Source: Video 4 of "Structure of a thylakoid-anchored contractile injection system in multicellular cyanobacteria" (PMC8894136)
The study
The authors examine the contractile injection system (CIS, a phage tail-like machine) of Anabaena sp. PCC 7120, using electron microscopy, light microscopy and mutants to ask how it is built, where it sits in the cell and what it may do, including under stress.

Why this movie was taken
It compares wild-type Anabaena with a CIS– mutant, which cannot assemble the system because the sheath gene cis2 is interrupted. Cultures were treated with UV-C light before filming. Brightfield (grey) is merged with fluorescence; red is chlorophyll autofluorescence, used in the paper as a marker of living cells. No CIS component is labelled. One image every 5 min over 3 h, ×40 objective. The printed clock gives time after UV treatment, apparently in hours:minutes. The first and last frames show different fields, so the two strains probably appear one after the other; which comes first is not certain from the caption. Scale bar 10 µm.

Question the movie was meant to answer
How do the filaments and their cells respond over the hours after UV treatment, and does the response depend on the CIS?

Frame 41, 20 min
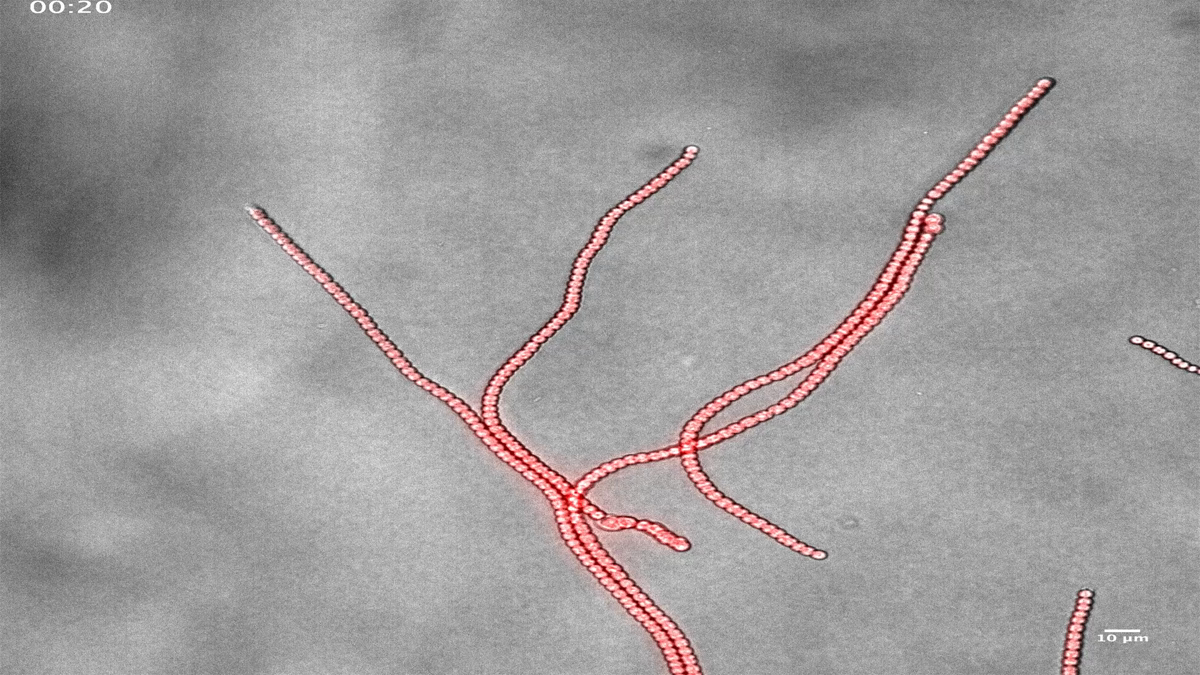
These are filaments of Anabaena, chains of vegetative cells that stay joined after division, share a continuous outer membrane and periplasm, and in other work exchange small molecules through septal junctions. Each cell photosynthesises on its thylakoids, and chlorophyll autofluorescence reports that this pigment is still in place. The opening title identifies this field as wild type, so these cells can assemble the CIS, which is unlabelled here. The study places it on the thylakoid membranes, where contraction could plausibly disrupt them; the mutant lacks a functional sheath. UV-C damages DNA and the photosynthetic machinery, so the experiment asks whether stressed cells break down differently when they can assemble the CIS.

Twenty minutes after treatment, the filaments are still intact: their cells form unbroken, bead-like rows containing chlorophyll, so there is no widespread lysis or fragmentation yet. Fluorescence is strongest where filaments bundle or cross, probably because their signals add up. The short filament end near the main crossing has enlarged, irregular cells, which may reflect stress or a division defect predating the UV. A filament at the field's edge looks almost white, but its cells do contain chlorophyll, partly masked by their bright centres in the merged image, so it is not evidence of early pigment loss. Retained chlorophyll alone does not show that cells are undamaged.

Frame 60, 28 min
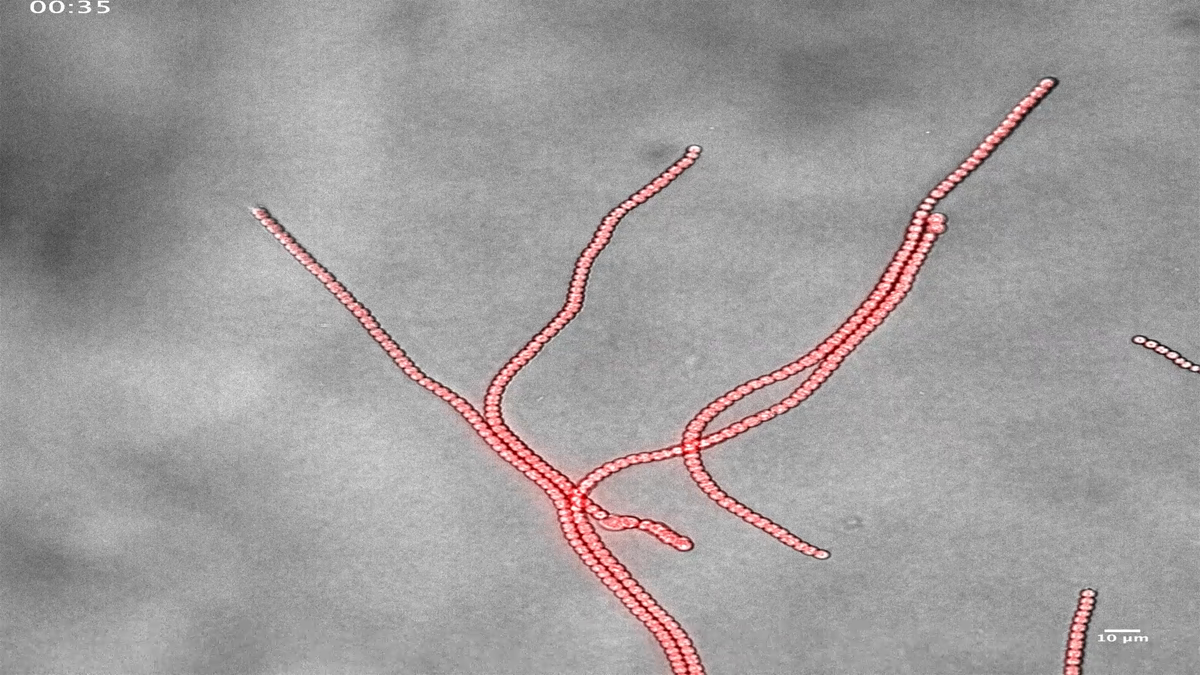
By 35 min on the printed clock, the filaments have not visibly responded further: the cell chains remain joined, no cell has burst or shrunk, and chlorophyll is still present along the same filaments. The slight common displacement is stage drift, not gliding. UV-C lesions in DNA and photosystems form during exposure itself, so damage is presumably already there, but over these 15 minutes it has not become envelope failure or gross pigment loss. Any lethal outcome must therefore develop more slowly, perhaps through failed repair, oxidative stress or thylakoid breakdown. CIS contraction in these wild-type cells would be invisible here unless it disrupted them.

The enlarged, irregular cells near the crossing keep their shape and chlorophyll, so they are not actively swelling. The pale filament at the edge is also unchanged and still contains chlorophyll, so it gives no sign of pigment loss in response to the UV.

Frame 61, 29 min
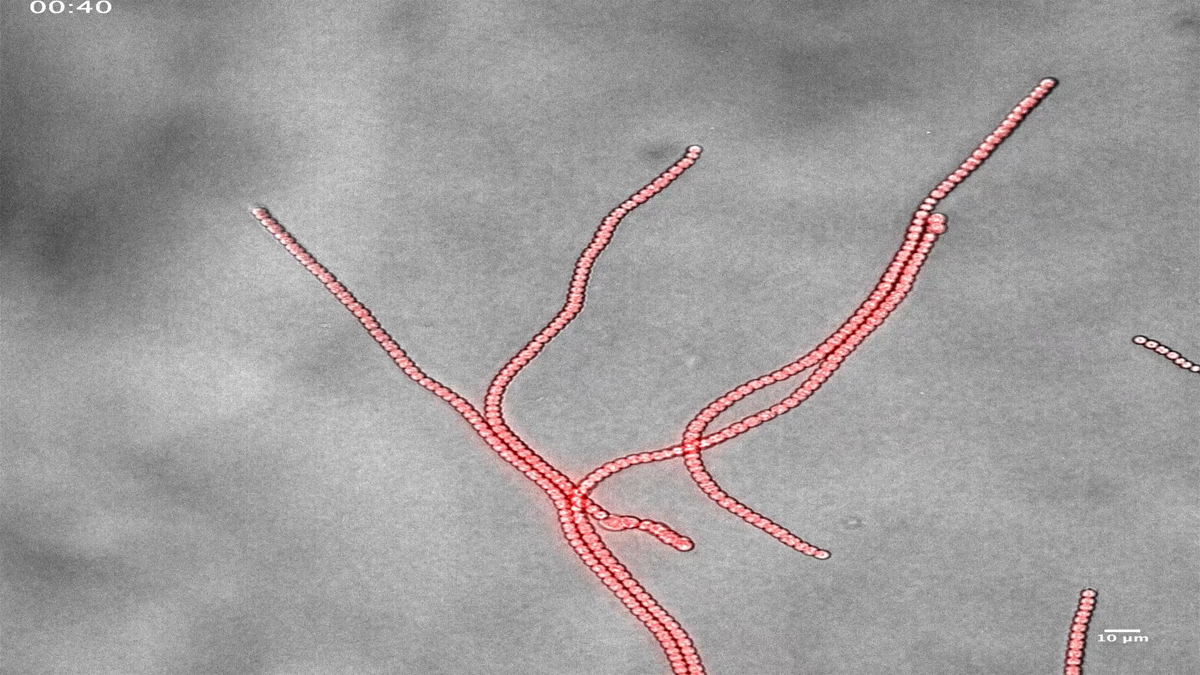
At 40 min on the printed clock, the filaments still show no visible response to the UV. Over these five minutes no cell lyses, no chain breaks, and chlorophyll stays in the same cells. Cell envelopes and most of the pigment-bearing thylakoids therefore still hold, although repair, oxidative stress or a halt in photosynthesis could be under way without changing either signal. The lack of elongation says little, because Anabaena normally takes many hours to double.

A few cells, including some at filament ends and those of the edge filament, look paler than their neighbours, but they contain chlorophyll and have not deteriorated; their bright centres mask part of the signal in the merged image. They should not be read as early casualties, and no chlorophyll loss is spreading from cell to cell along the chains. None of this yet separates a wild-type response from that of a CIS– strain.

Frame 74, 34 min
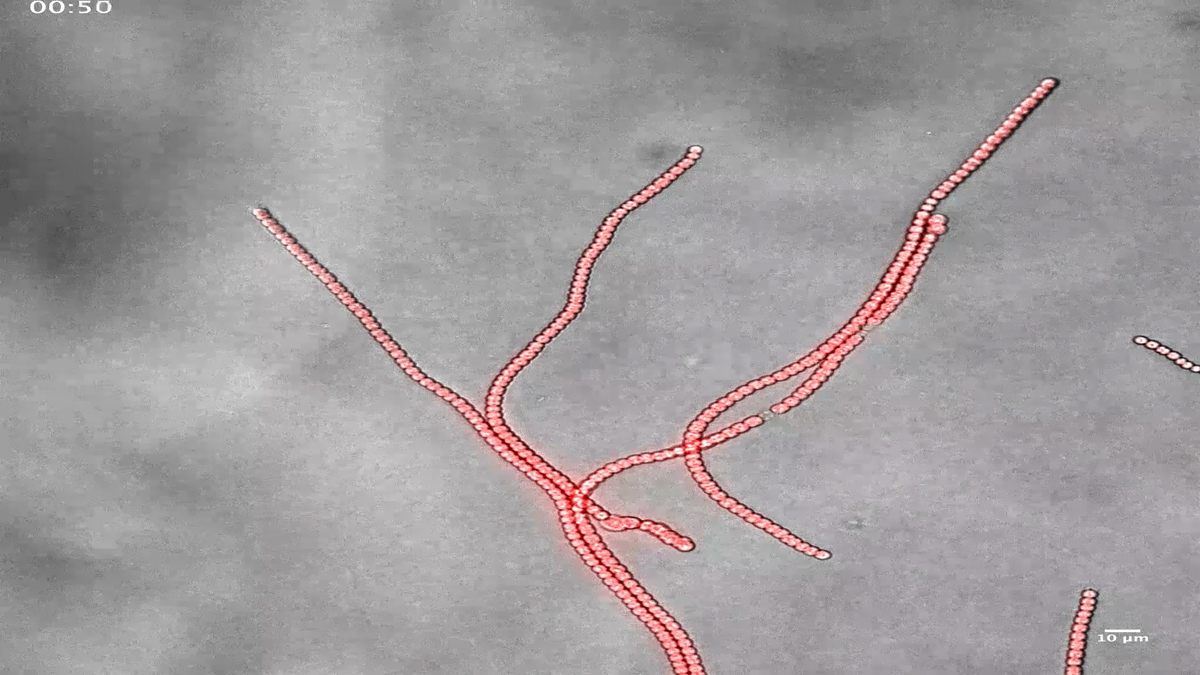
The first clear cell deaths appear now: a few cells within one filament collapse, breaking the pigmented chain at two places. At 45 min on the printed clock this filament was continuous; by 50 min, the stretch beyond the crossing and a second site alongside its bundled neighbour have each lost roughly one or a few cells. Pale outlines without clear chlorophyll remain in the gaps. Loss of the signal within one imaging interval points to sudden failure of cell integrity, not gradual bleaching. So damage may build up slowly, but the final collapse is abrupt. Whether the thylakoids themselves break up cannot be told from chlorophyll alone: in this study's tomogram of an Anabaena ghost cell, thylakoid sheets are still present.

The fragments stay in line, and cells flanking the gaps keep their shape and chlorophyll. Each cell has its own cytoplasmic membrane, and in other work a protonophore made Anabaena cells stop exchanging dye with neighbours, as if their septal junctions had closed [PMC7845620]; this could protect the flanking cells. The two separated sites suggest cell-to-cell differences in damage or lysis threshold. CIS action is possible, but UV-induced envelope failure or another lytic pathway could look the same.

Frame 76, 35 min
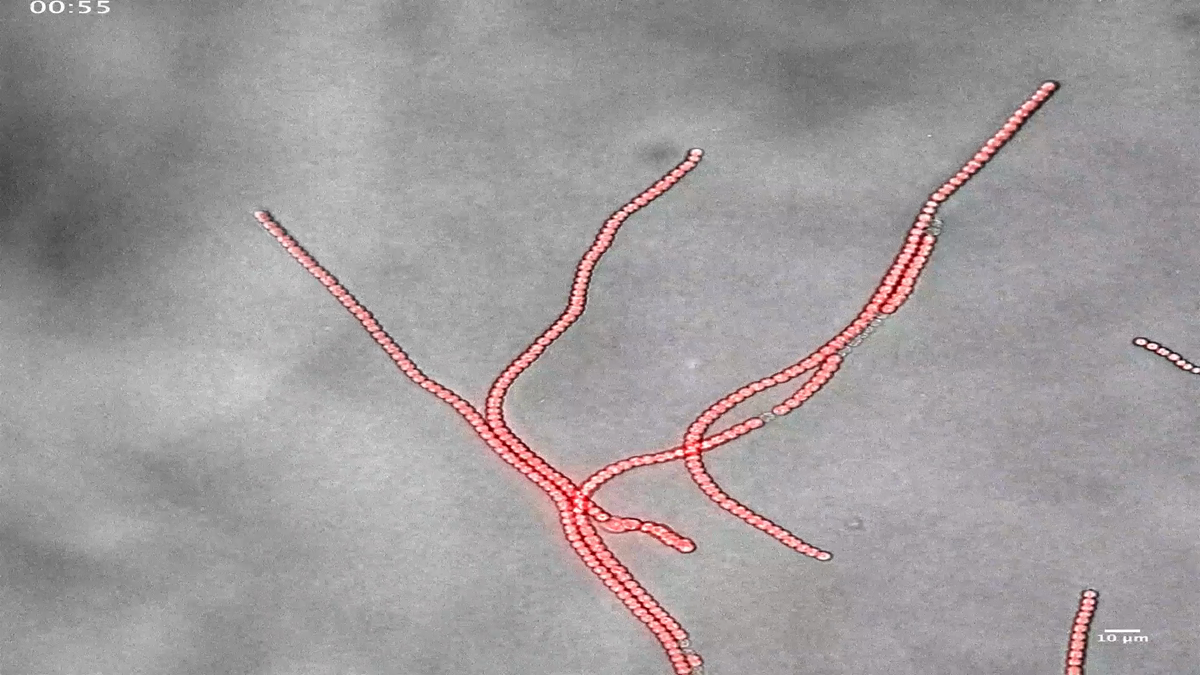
Cell death is now spreading along the damaged filament and starting elsewhere. At its broken site in the bundle, several cells next to the gap, mostly on the side toward the crossing, have lost their chlorophyll within five minutes. So have the swollen cells at that filament's tip, and a few cells in the bundle near the field's lower edge. The first gap has not widened, and the filament lying alongside stays pigmented, so a dying cell does not inevitably kill its neighbours, and contact between filaments is not enough.

The dead cells persist as pale ghosts in a row. Brightfield cannot show which layer holds their outline. In the study's tomogram of an Anabaena ghost cell, thylakoid sheets remain and the outermost one, carrying CIS particles, faces the environment, so here too the remnant may be a thylakoid body whose outer envelope has failed rather than an empty wall. Another group's summary of the study says that the thylakoid CIS may induce such lysis under stress [PMC10066040], but UV damage alone could also breach the envelope. Clustering could reflect a spreading trigger or shared vulnerability among sister cells.

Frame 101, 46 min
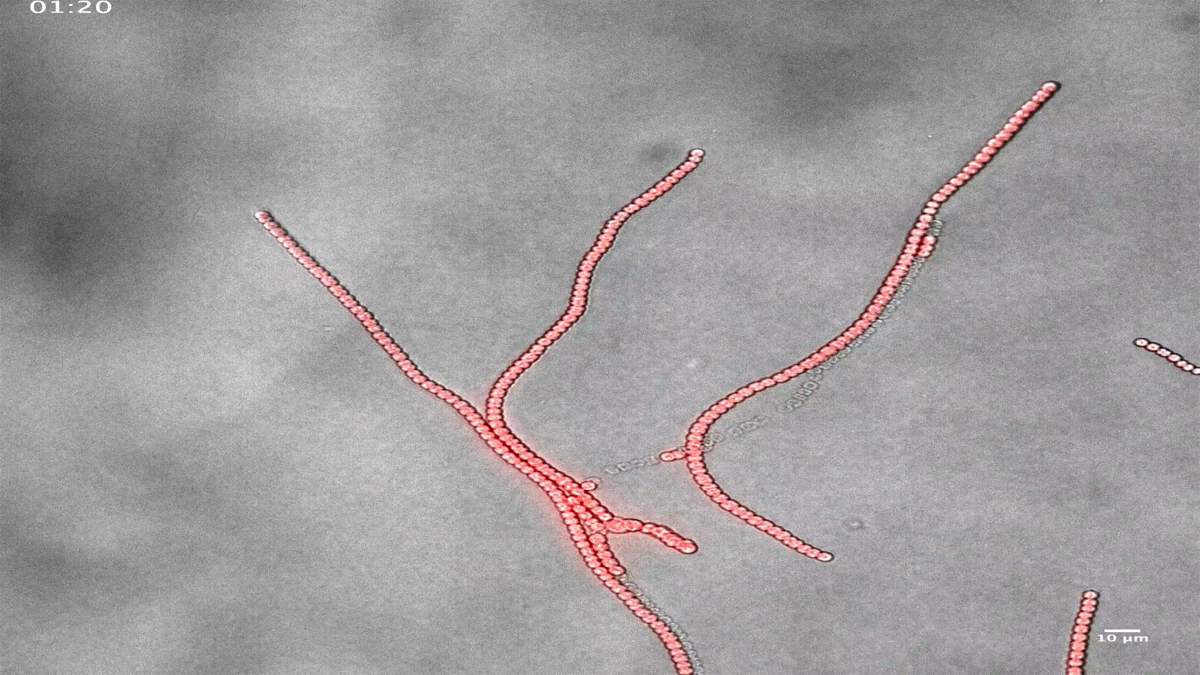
Cell death now sweeps along whole filaments instead of staying in isolated patches. Between 55 min and 1 h 20 min on the printed clock, the damaged filament loses pigmented cells on both sides of its gaps, a few cells every five minutes, until only a short stretch in the upper bundle and a couple of cells at the crossing remain in that arm. By 1 h 10 min several cells also die together between the crossing and the main bundle, away from the existing fronts, so death both extends to neighbours and starts at new sites. One lower-bundle filament, possibly the same chain, empties from near the field's edge toward the junction, with a separate gap opening ahead of the front at 1 h 05 min.

The filaments touching these ghosts keep their chlorophyll. This fits a susceptibility that belongs to the filament, through shared history or a signal passing along its joined cells, better than killing by released contents. The continuing spread weakens my suggestion that closed septal junctions protect neighbours. Ghosts remain in rows, so something still holds the remnants in place, whether residual envelope or the attached thylakoid bodies. Whether CIS drives this loss remains open.

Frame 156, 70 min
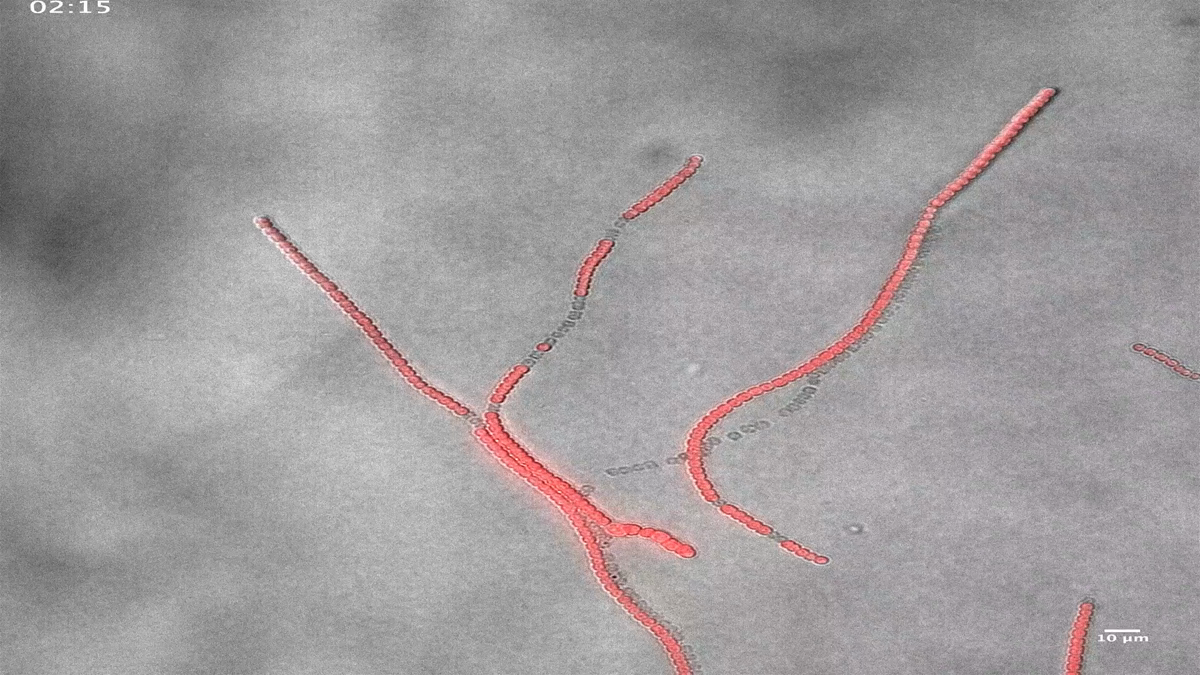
The filaments that had been spared now start to die, so the first one was early rather than uniquely susceptible. By 1 h 45 min on the printed clock its last pigmented cells in the crossing arm are gone, while the others remain continuous. By 1 h 55 min the middle filament has short gaps near its free end and beside the bundle. A third has opened between them by 2 h 00 min and lengthens over the next 15 minutes, stranding a single pigmented cell among ghosts. The left filament starts to break where it enters the bundle at 2 h 05 min, and the curved filament breaks near its lower end by 2 h 10 min.

Scattered starts, and gaps that stay small while another expands, suggest each cell reaches its own lysis threshold, with neighbours sometimes but not always following. Delayed UV damage, a lytic programme or CIS-assisted lysis could all produce this. The short edge filament keeps chlorophyll in all its visible cells.

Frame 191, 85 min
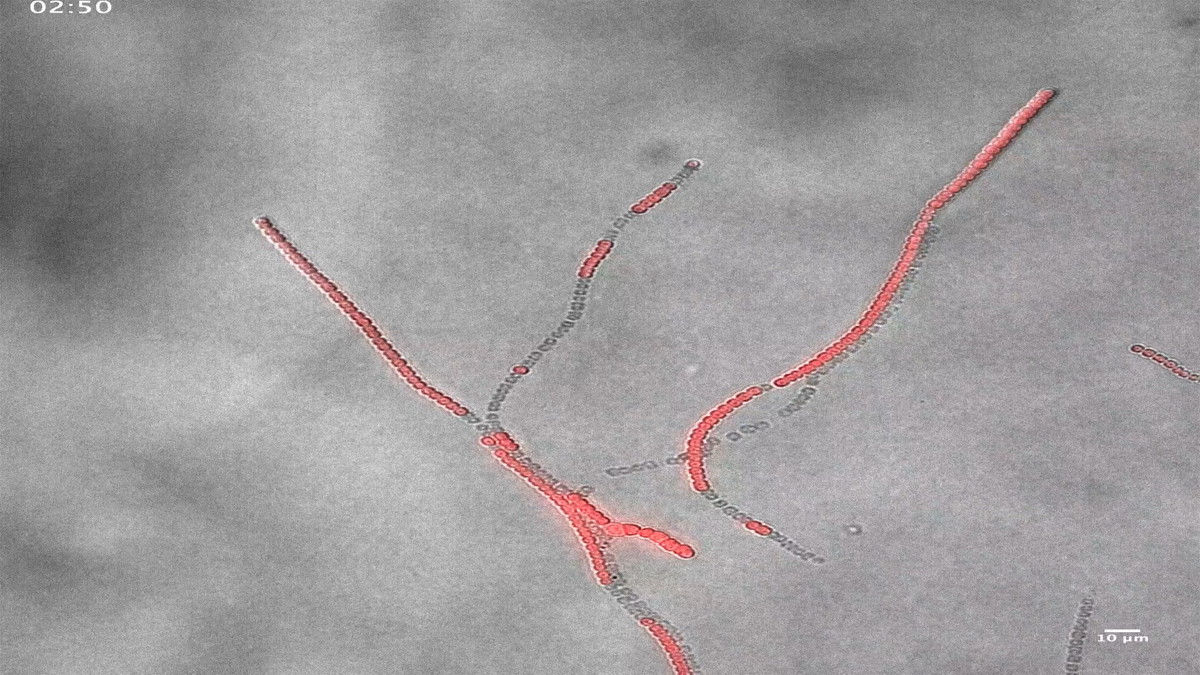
Lysis is now widespread and accelerating, with each filament breaking into pigmented islands separated by ghosts. By 2 h 25 min on the printed clock, the stranded cell in the middle filament and the curved filament's detached lower tip have lost chlorophyll. Most losses follow from about 2 h 30 min: the curved filament breaks near its middle, gaps open within the bundle and its lower arm, and the middle filament empties where it meets the bundle, leaving one pigmented cell in that stretch by 2 h 50 min; its two outer islands persist. The separate filament near the lower edge turns to ghosts between 2 h 30 min and 2 h 50 min, partly from its free end, so lysis does not require contact with dying filaments.

This timing suggests many cells are reaching a delayed failure point, with death often but not always passing to neighbours. The ghosts stay in register but are about a third narrower than the living cells were, as expected if turgor is lost or the envelope no longer encloses the contents. The enlarged cells of the short branch stay pigmented, so abnormal shape does not predict early lysis. The curved filament's upper part and most of the left filament also survive. CIS involvement cannot be judged without the other strain.

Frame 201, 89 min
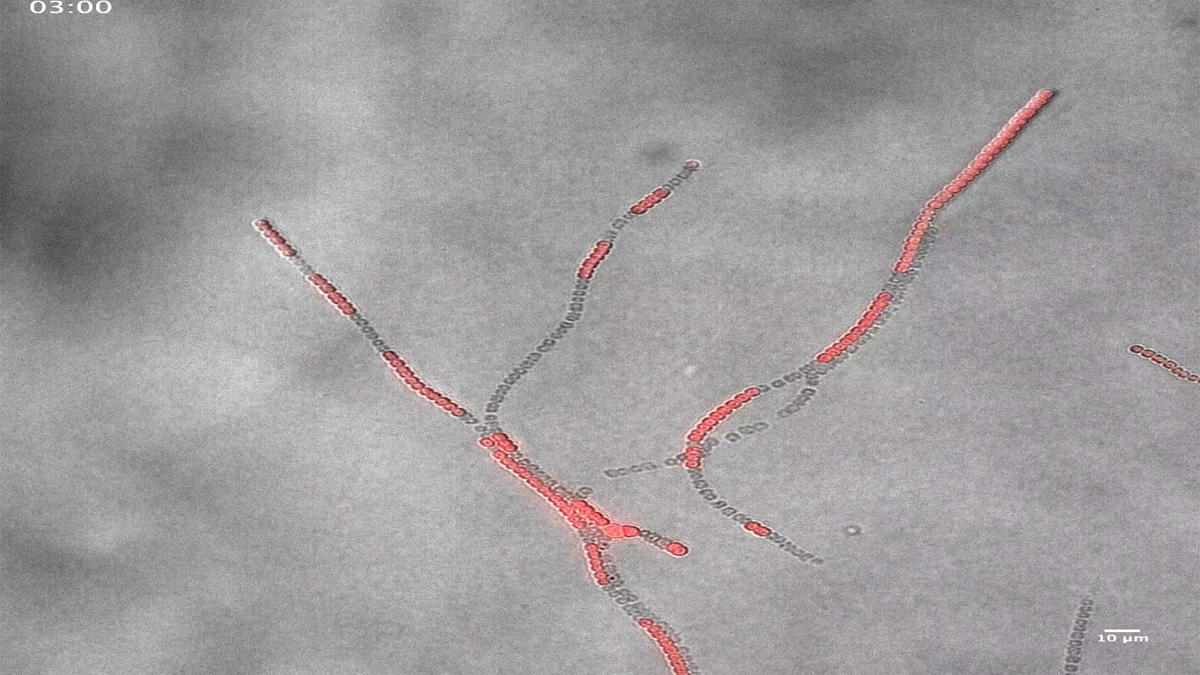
Lysis now reaches the last groups that had looked resistant, and it takes runs of adjoining cells almost together. By 2 h 55 min on the printed clock, the curved filament's middle gap has lengthened by several cells, mainly toward its upper free end, and a second gap has opened farther up; near the crossing its lower run also loses cells by 3 h. In those last five minutes the left filament's free arm, continuous outside the bundle until then, gains two separate gaps of several ghosts each. The enlarged cells in the middle of the short branch have also lost their chlorophyll, so they were late to lyse, not exempt.

Sister cells probably share damage and lysis timing, or one collapse quickly triggers the next through the filament. Spread still stops: both pigmented islands in the middle filament persist between ghosts, though its lone cell is gone. Closed septal junctions or a higher lysis threshold could explain these survivors. At three hours this wild-type field shows delayed, patchy lysis; only the other strain can test CIS dependence.

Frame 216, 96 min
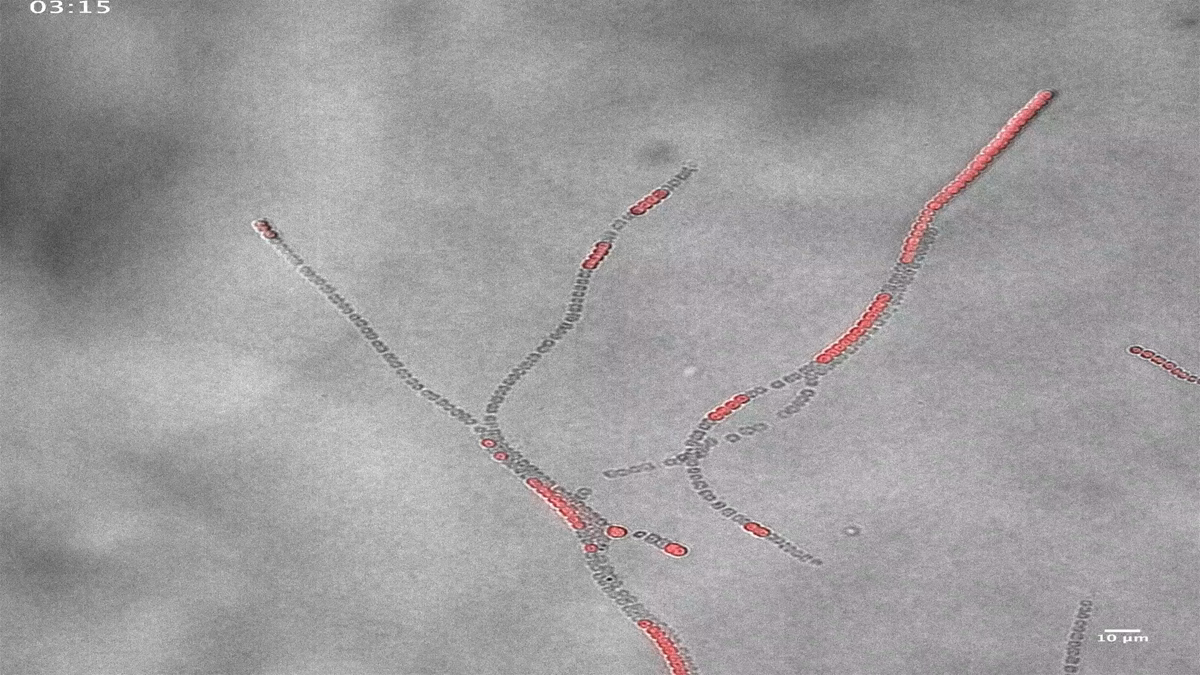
The left filament now collapses almost completely, with death running outward from its existing gaps. Between 3 h 00 min and 3 h 10 min on the printed clock, its middle island shrinks and vanishes; by 3 h 15 min the island near the bundle has gone too, leaving about two pigmented cells at the tip. Losses at gap edges favour a trigger passing along the chain over fully independent lysis, although sister cells with similar damage could fail in sequence.

The bundle follows abruptly. The stretch of its lower arm just below the junction loses nearly all its pigmented cells between 3 h 05 min and 3 h 10 min, while the run nearer the field's edge persists; then most upper-bundle cells and enlarged junction cells lose chlorophyll within five minutes. Single pigmented cells surviving among ghosts show that contact with dead neighbours is not immediately lethal. The curved filament erodes beside the crossing, but its long distal run largely endures, perhaps through less damage or better repair. CIS dependence remains untested.

